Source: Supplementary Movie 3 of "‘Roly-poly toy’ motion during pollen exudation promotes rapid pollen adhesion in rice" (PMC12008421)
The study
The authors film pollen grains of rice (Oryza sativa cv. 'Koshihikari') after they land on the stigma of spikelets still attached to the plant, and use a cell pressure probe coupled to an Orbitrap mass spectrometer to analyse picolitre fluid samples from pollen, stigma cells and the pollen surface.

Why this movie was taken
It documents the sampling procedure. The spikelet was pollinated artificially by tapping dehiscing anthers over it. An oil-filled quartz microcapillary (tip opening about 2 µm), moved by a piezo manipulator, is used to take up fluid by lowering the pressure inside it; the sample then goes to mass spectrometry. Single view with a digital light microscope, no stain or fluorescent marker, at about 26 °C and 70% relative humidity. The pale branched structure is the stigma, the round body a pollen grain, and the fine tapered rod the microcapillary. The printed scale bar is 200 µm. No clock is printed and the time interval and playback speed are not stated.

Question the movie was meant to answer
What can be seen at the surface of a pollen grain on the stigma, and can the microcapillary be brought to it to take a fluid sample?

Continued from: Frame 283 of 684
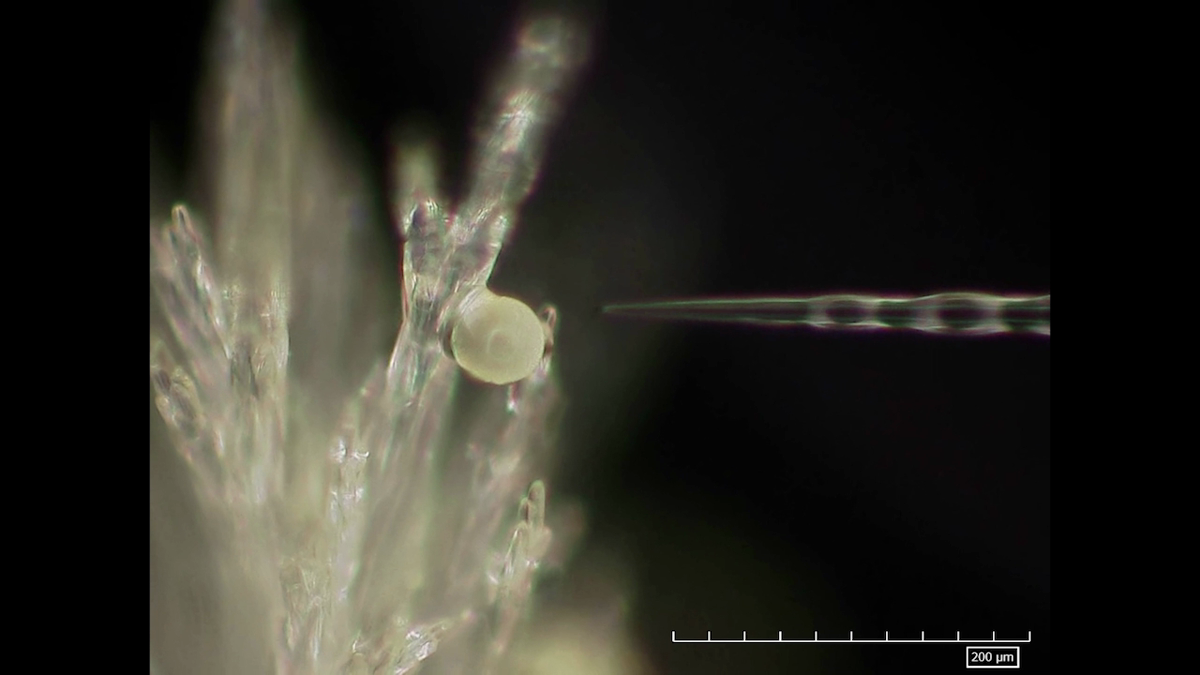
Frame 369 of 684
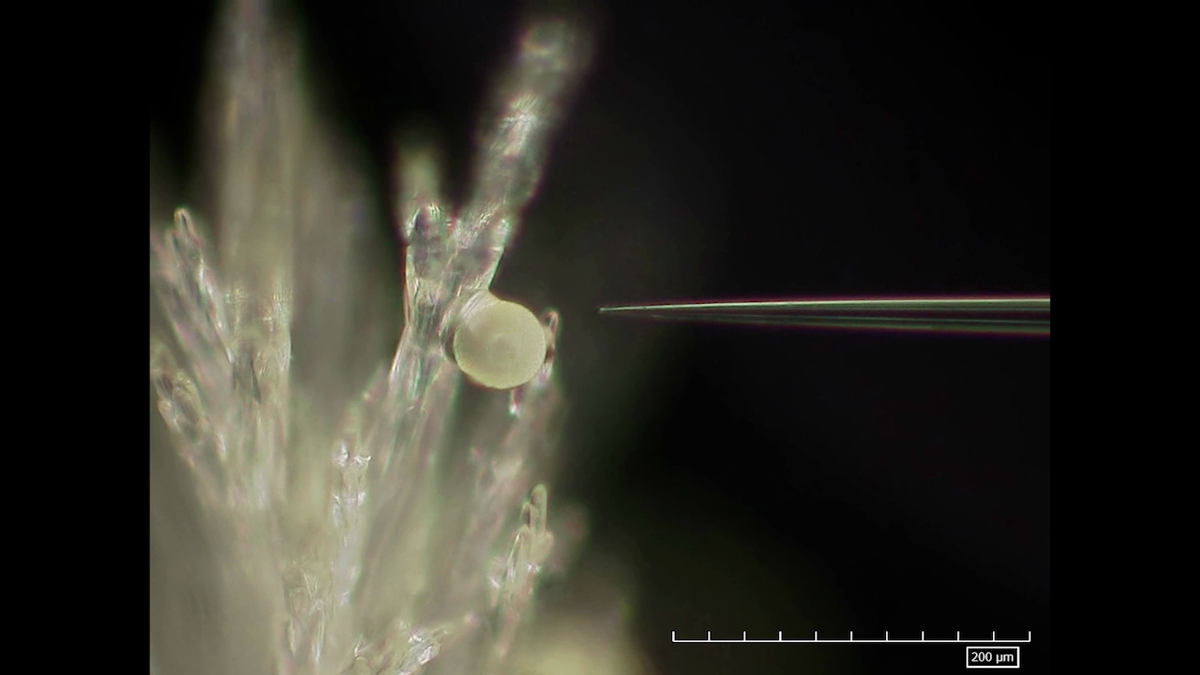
The pollen grain stays anchored to its branch and shows no visible physiological response while the sampling tip waits about 30 µm from its surface. Grain and nearby papillae sink together by roughly 3 µm, the grain remains about 50 µm across, and the foot does not measurably stretch or spread. Any water passing through the contact is still too little to show as swelling. The ring on the exposed face fades again to a faint disc, with no bulge in profile, so surface fluid remains unproven. No tube has emerged.

The liquid beads on the capillary slide toward the shaft, flatten and are gone about halfway through, leaving a nearly smooth outline. This supports the earlier idea of expelled oil creeping toward thicker quartz, since withdrawal through the tip should draw it the other way; evaporation of a watery liquid could contribute. Clearing the outside would reduce the chance of oil reaching the grain, but no plant fluid has been taken.

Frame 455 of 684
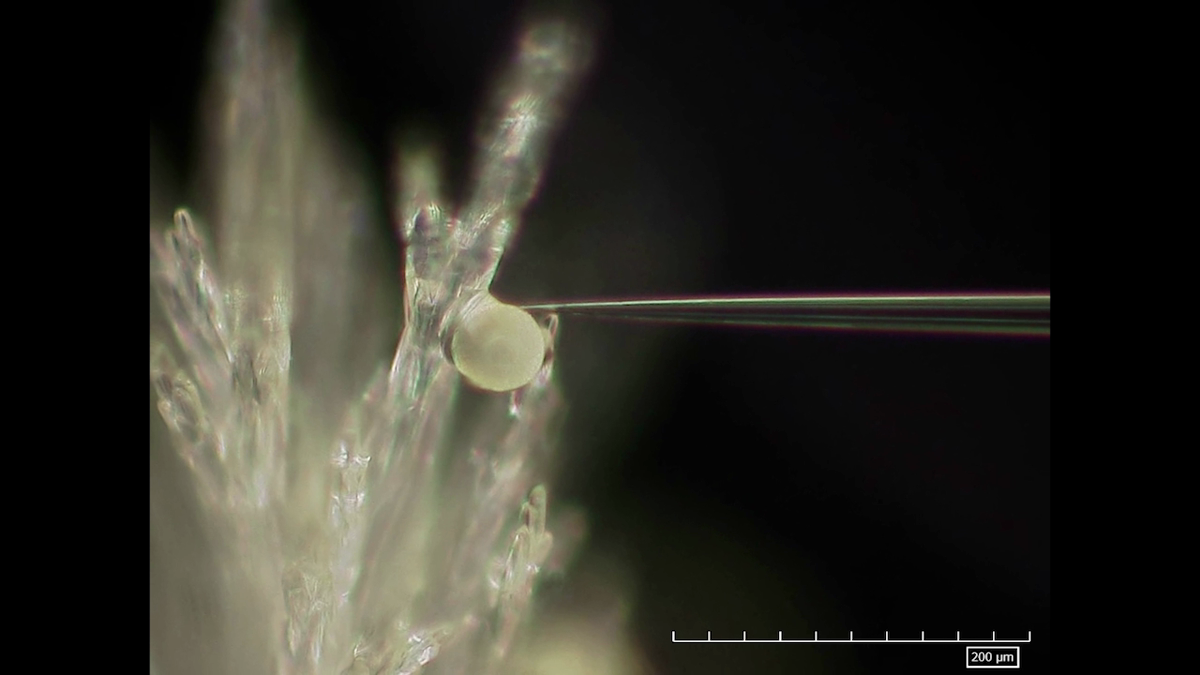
The pollen grain keeps its turgid, round form as the capillary tip reaches its margin, so there is no sign that its wall has been pierced. A punctured turgid grain would be expected to leak cytoplasm or lose its rounded outline, and neither is seen. The tip waits at first, then advances about 40 µm in the middle of the interval, crossing the 30 µm gap and passing a little way along the grain's margin, and later edges some 4–7 µm further. It now overlaps or meets the grain's rim on the side near the foot.

During that last edging the grain shifts about 1 µm away from the tip while its branch stays almost still, unlike the earlier shared sways. The movement is small, but it suggests that the tip is now in gentle contact, perhaps through a film of fluid, rather than lying just in front or behind. The foot is not visibly stretched. This placement would suit taking fluid from the surface rather than from the cytoplasm, but no droplet or uptake can be confirmed. The face shows only a faint disc, and no tube has emerged.

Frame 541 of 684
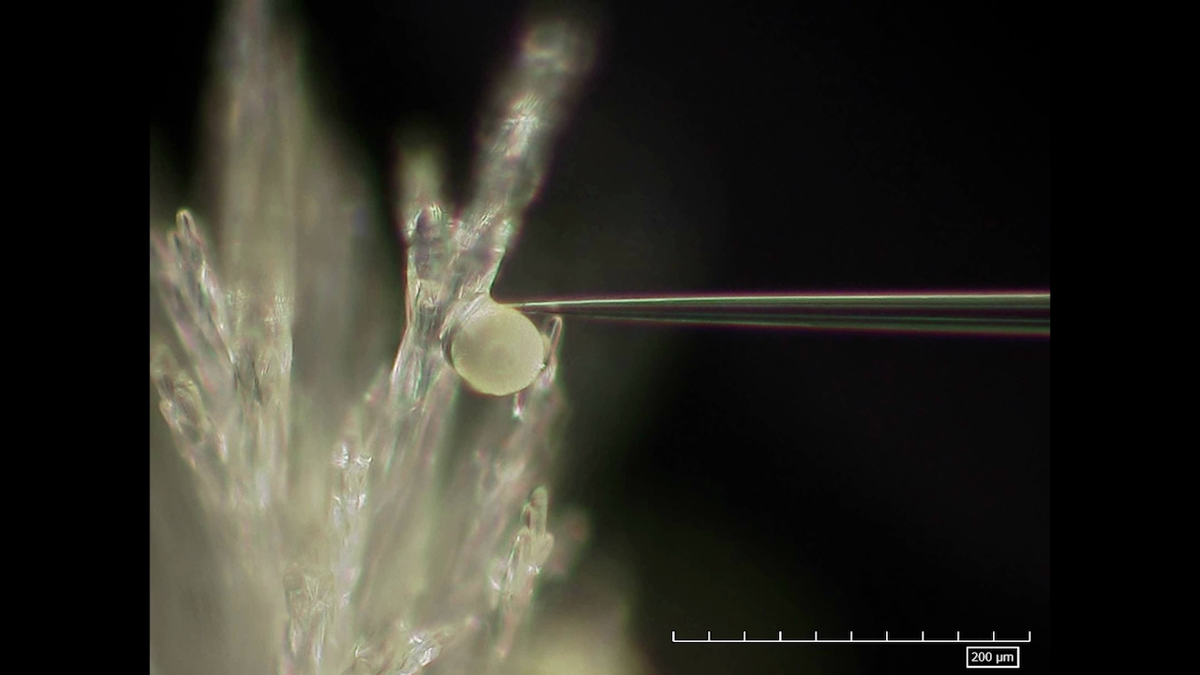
The pollen grain gives further against its stigma branch but stays anchored, which strengthens the evidence that the capillary is touching the pair. The tip slides roughly 20–25 µm farther in all, more than half of it in a quick step midway, into the angle between grain, foot and branch. At about that step the grain shifts some 2 µm away from the tip while the branch barely moves, and the finger-like papilla on its far side is displaced by a similar amount. The grain probably presses on that papilla, so it is supported from two sides. It then largely holds its new position, and slightly more of the clear foot is exposed beside it. The joint is therefore probably compliant, like a soft adhesive, though a small tilt of the grain could look similar.

The grain remains round and about 50 µm across, with no leakage, so the wall is probably intact. This placement would suit sampling fluid at the foot or grain surface, but neither uptake nor shrinkage of the foot is visible. The ring faintly returns on the grain's face, and no tube has emerged.

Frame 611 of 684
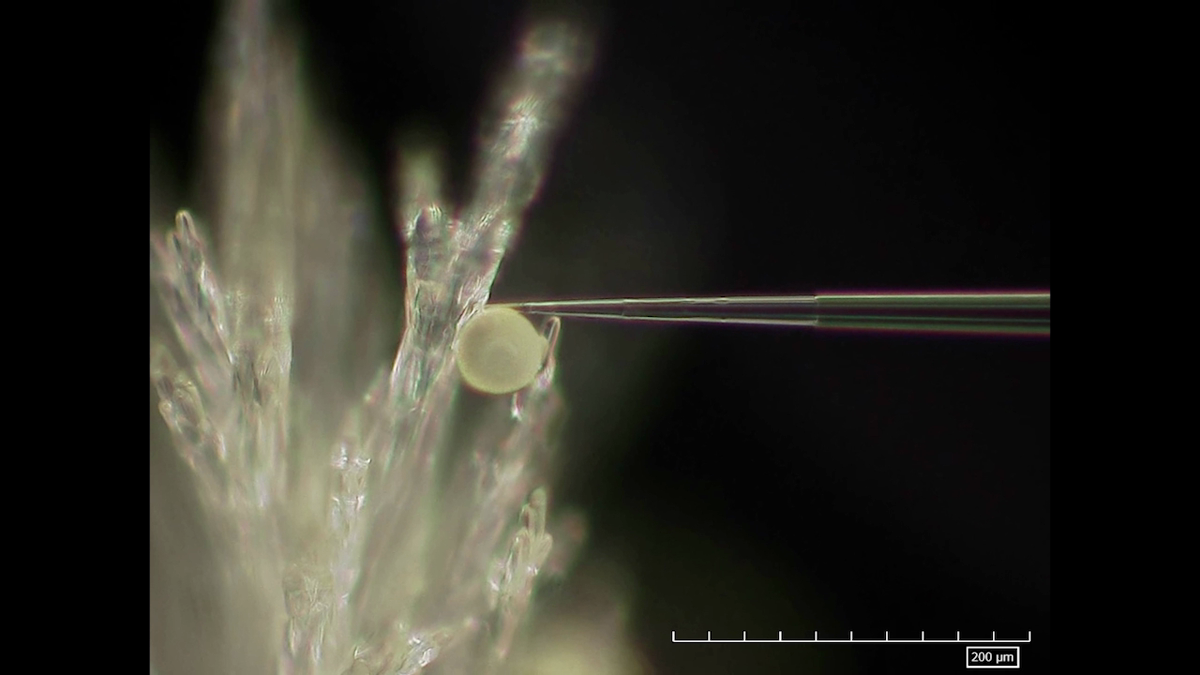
The capillary draws up most of the visible foot, which drains from beside the pollen grain as a boundary recedes inside the quartz. This boundary retreats quickly at first, reaching about 145 µm from the tip within the first third of the interval, then slows and nearly stops at about 190 µm. It fits oil withdrawn by lowered pressure. Meanwhile the smooth bridge between grain and branch collapses into their angle and creases on the branch surface come into view, so the foot behaves largely as mobile fluid rather than a rigid cell or solid glue. This strongly weakens the papilla interpretation.

Faint steps appear in the capillary as the boundary passes, and then keep their places while it recedes further. They are more likely traces of oil left on the quartz than moving plugs of air, though some trapped air is not excluded. The grain stays round, without leakage or collapse, so a large withdrawal of cytoplasm is unlikely. Its measured diameter falls by about 1 µm late in the interval, but a lost fluid coat or its softening edge could produce that. It shifts by only about 1 µm relative to the branch, so some attachment persists. No tube has emerged.

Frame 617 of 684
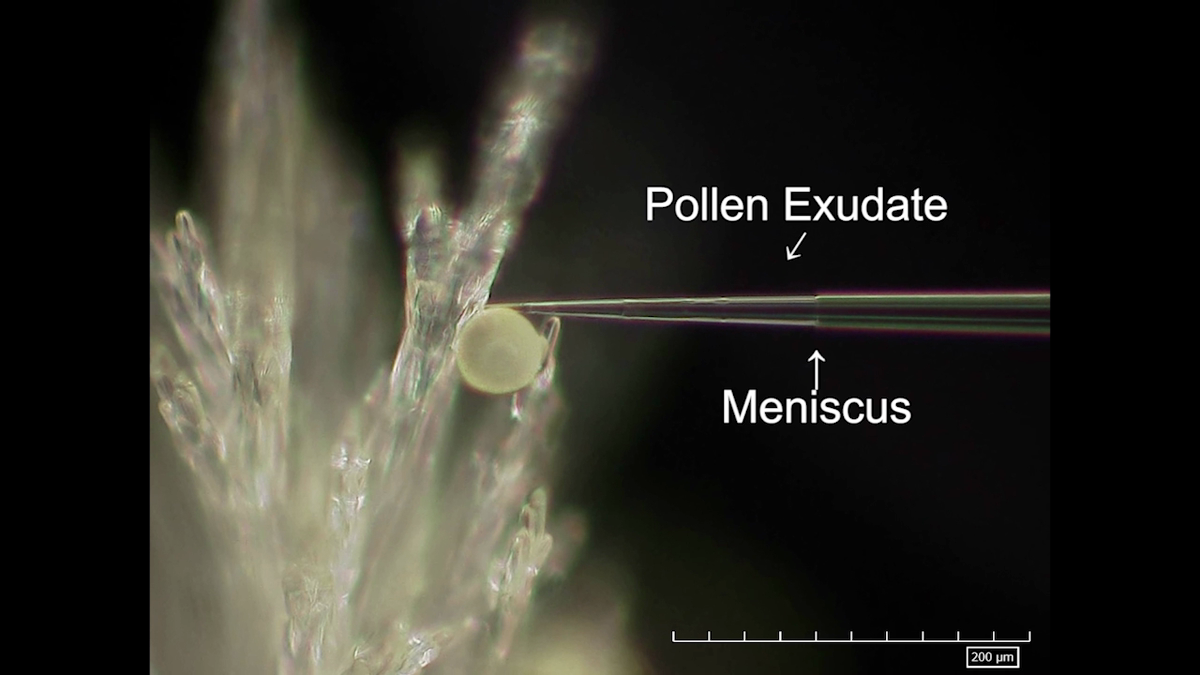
The grain and stigma do not visibly change over these six frames, and uptake has stopped: the boundary in the capillary stays about 190 µm from the tip. The authors now label it "Meniscus" and the fluid on its tip side "Pollen Exudate", which supports my earlier reading that mobile fluid at the contact was drawn up, and attributes that fluid to the pollen. These pictures alone cannot exclude a stigma contribution. In the authors' first film, however, clear droplets swell on the free face of captured grains, away from the stigma, which favours the pollen as a source.

Such fluid may help couple the two partners for water transfer; that role is plausible here but not shown. From its outer taper, the filled part could hold at most about 13–20 pL, and less because of wall thickness. A 50 µm grain holds about 65 pL, and this one stays round without leakage, fitting surface sampling. It remains in place, with no tube.

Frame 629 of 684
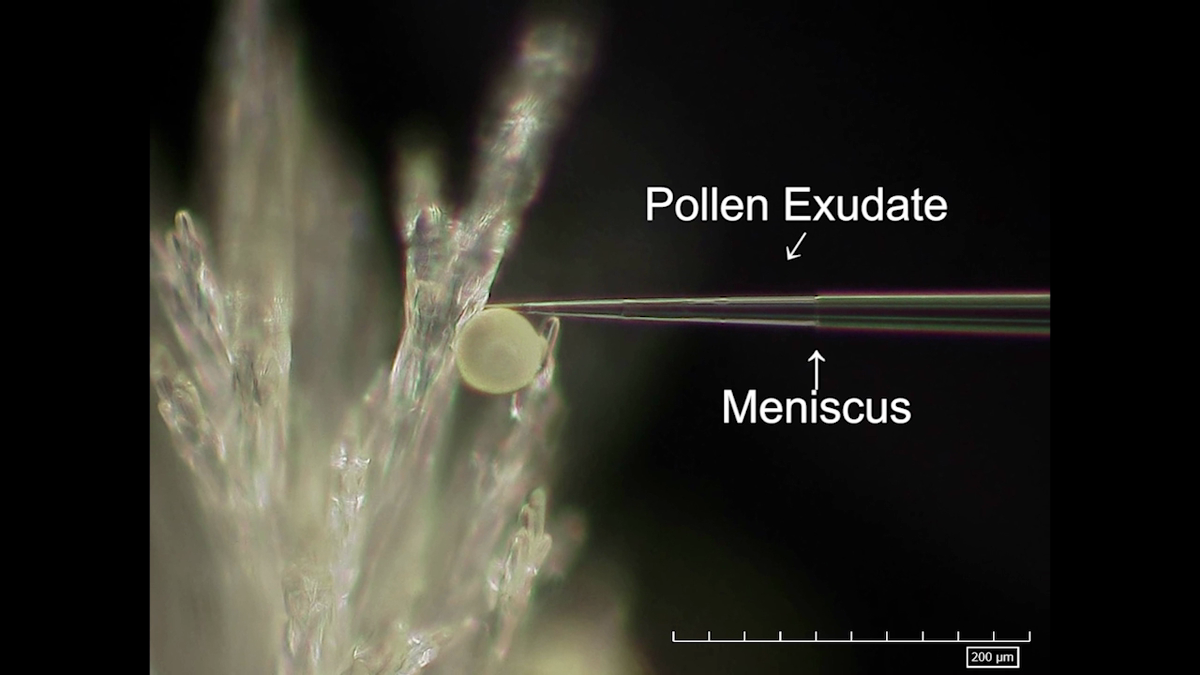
The pollen grain and stigma show no visible physiological change over these twelve frames, and the drawn-up exudate is being held rather than added to. The meniscus stays about 190 µm from the tip, so pressure and capillary forces are probably close to balance, or little mobile fluid remains within reach of the tip.

The drained foot beside the grain does not visibly refill, so neither pollen nor papillar cells are replacing the fluid at a detectable rate, although the tip still partly hides this contact and slow secretion could go unseen. The grain stays round and slightly under 50 µm across, without leakage or wrinkling, which continues to fit surface sampling rather than loss of cytoplasm. It also keeps its place against the branch, so whatever attachment is left is enough to hold it. No tube has emerged.

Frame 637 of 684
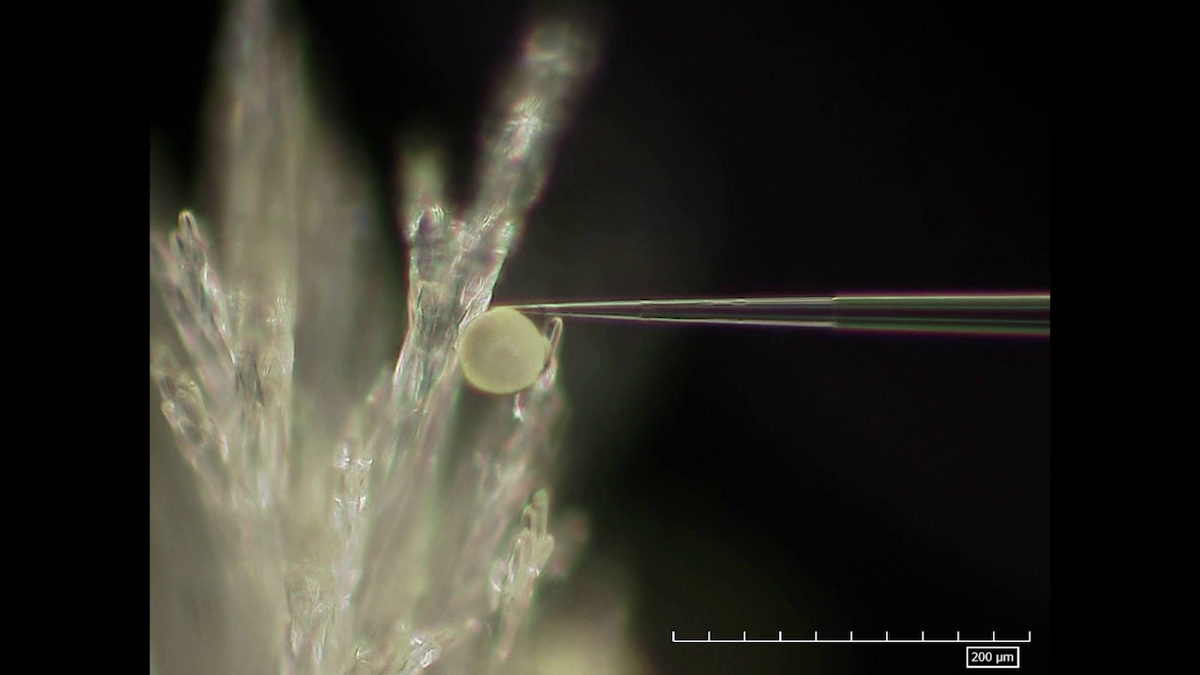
The capillary is probably beginning to withdraw with its sample, while the grain and stigma show no visible physiological change. The meniscus and the faint steps on its tip side move about 10 µm away from the grain together, slowly at first and then faster. The steps had kept their places on the quartz while the meniscus receded during uptake, so their equal shift shows the whole capillary sliding back better than renewed uptake, although its fine tip still overlaps the grain's margin and cannot be followed clearly.

Grain and neighbouring branches shift together by only 1–2 µm, so the grain is not being peeled away and the remaining joint holds. No strand of fluid is seen stretching after the tip. The foot does not visibly refill, and the grain stays round and slightly under 50 µm across, without leakage, again consistent with surface sampling. No tube has emerged.

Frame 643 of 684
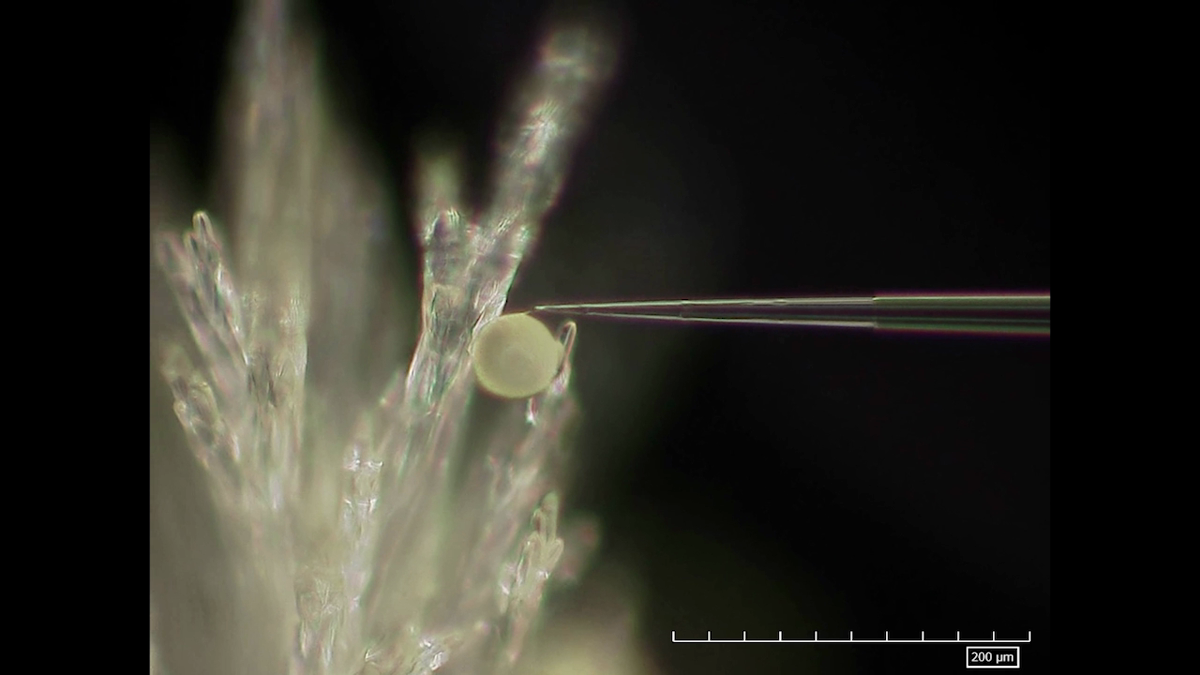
The stigma keeps hold of the pollen grain as the capillary withdraws its sample, now confirmed because the tip has emerged from the grain–branch angle. The meniscus and faint steps all retreat by about 22–24 µm, so the column is carried away rather than drawn further up. Grain and branch barely move at first, then shift about 8 µm in the same direction, while the tip remains joined to the grain's upper margin by a thin line, probably a stretched film of exudate.

Sticky exudate is therefore probably tugging the stigma. Neighbouring branches move nearly as far, but structures near the stigma base move only about 5 µm, so the stigma is bending. The earlier sways carried base and branches equally, which makes a chance sway of the whole spikelet less likely. The grain keeps its place against its branch, showing that attachment survives removal of most of the foot, perhaps through residual coat or fluid. It stays round at just under 50 µm, without leakage or a tube, which further supports surface sampling.

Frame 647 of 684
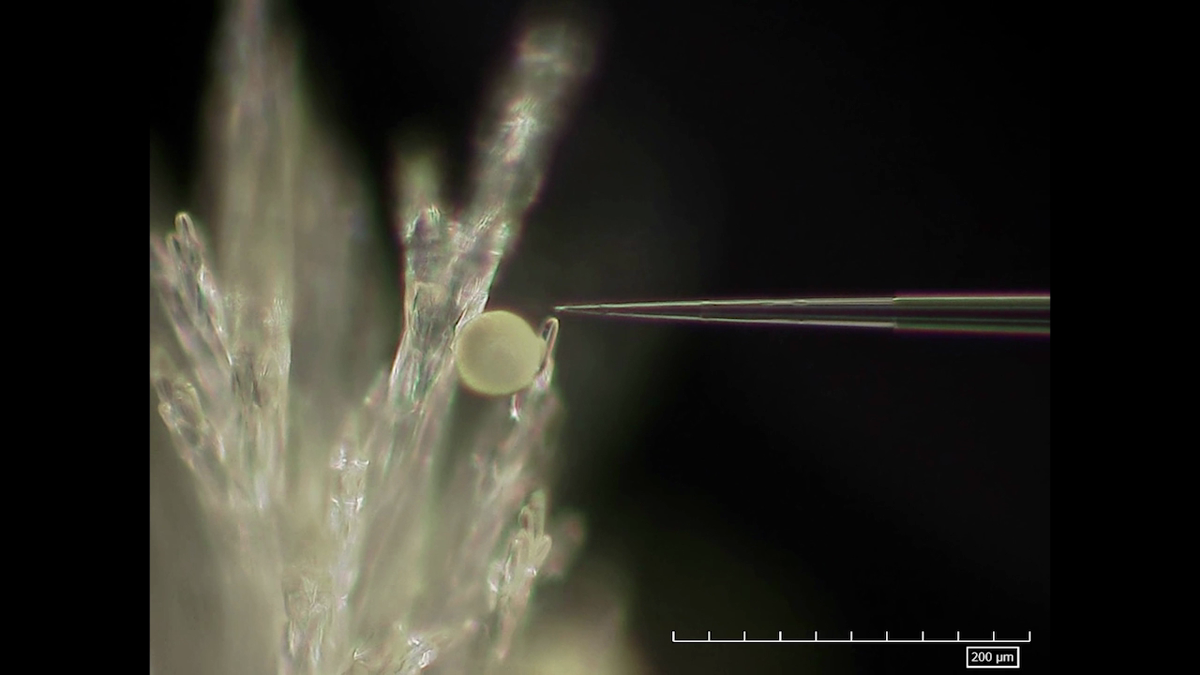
The stigma probably springs back as the last sticky link to the capillary gives way. The thin film between the grain's upper margin and the tip is still present at first, but it is gone once the grain, its branch and neighbouring branches have moved about 9–10 µm away from the tip. Structures nearer the stigma base move less, as expected of an elastic organ bending on its attachment. This recoil reverses the previous shift toward the capillary, which strengthens the tugging explanation over a chance sway, although the moment of rupture is not caught.

The grain recoils with its branch instead of coming away with the tip, so what remains of its attachment withstood a real pull, a stronger test than the earlier swaying. It remains round at about 50 µm, without leakage or a tube. The meniscus and tip retreat together by about 11 µm, so the exudate sample is carried off with no further uptake, leaving the tip roughly 15 µm clear of the grain.

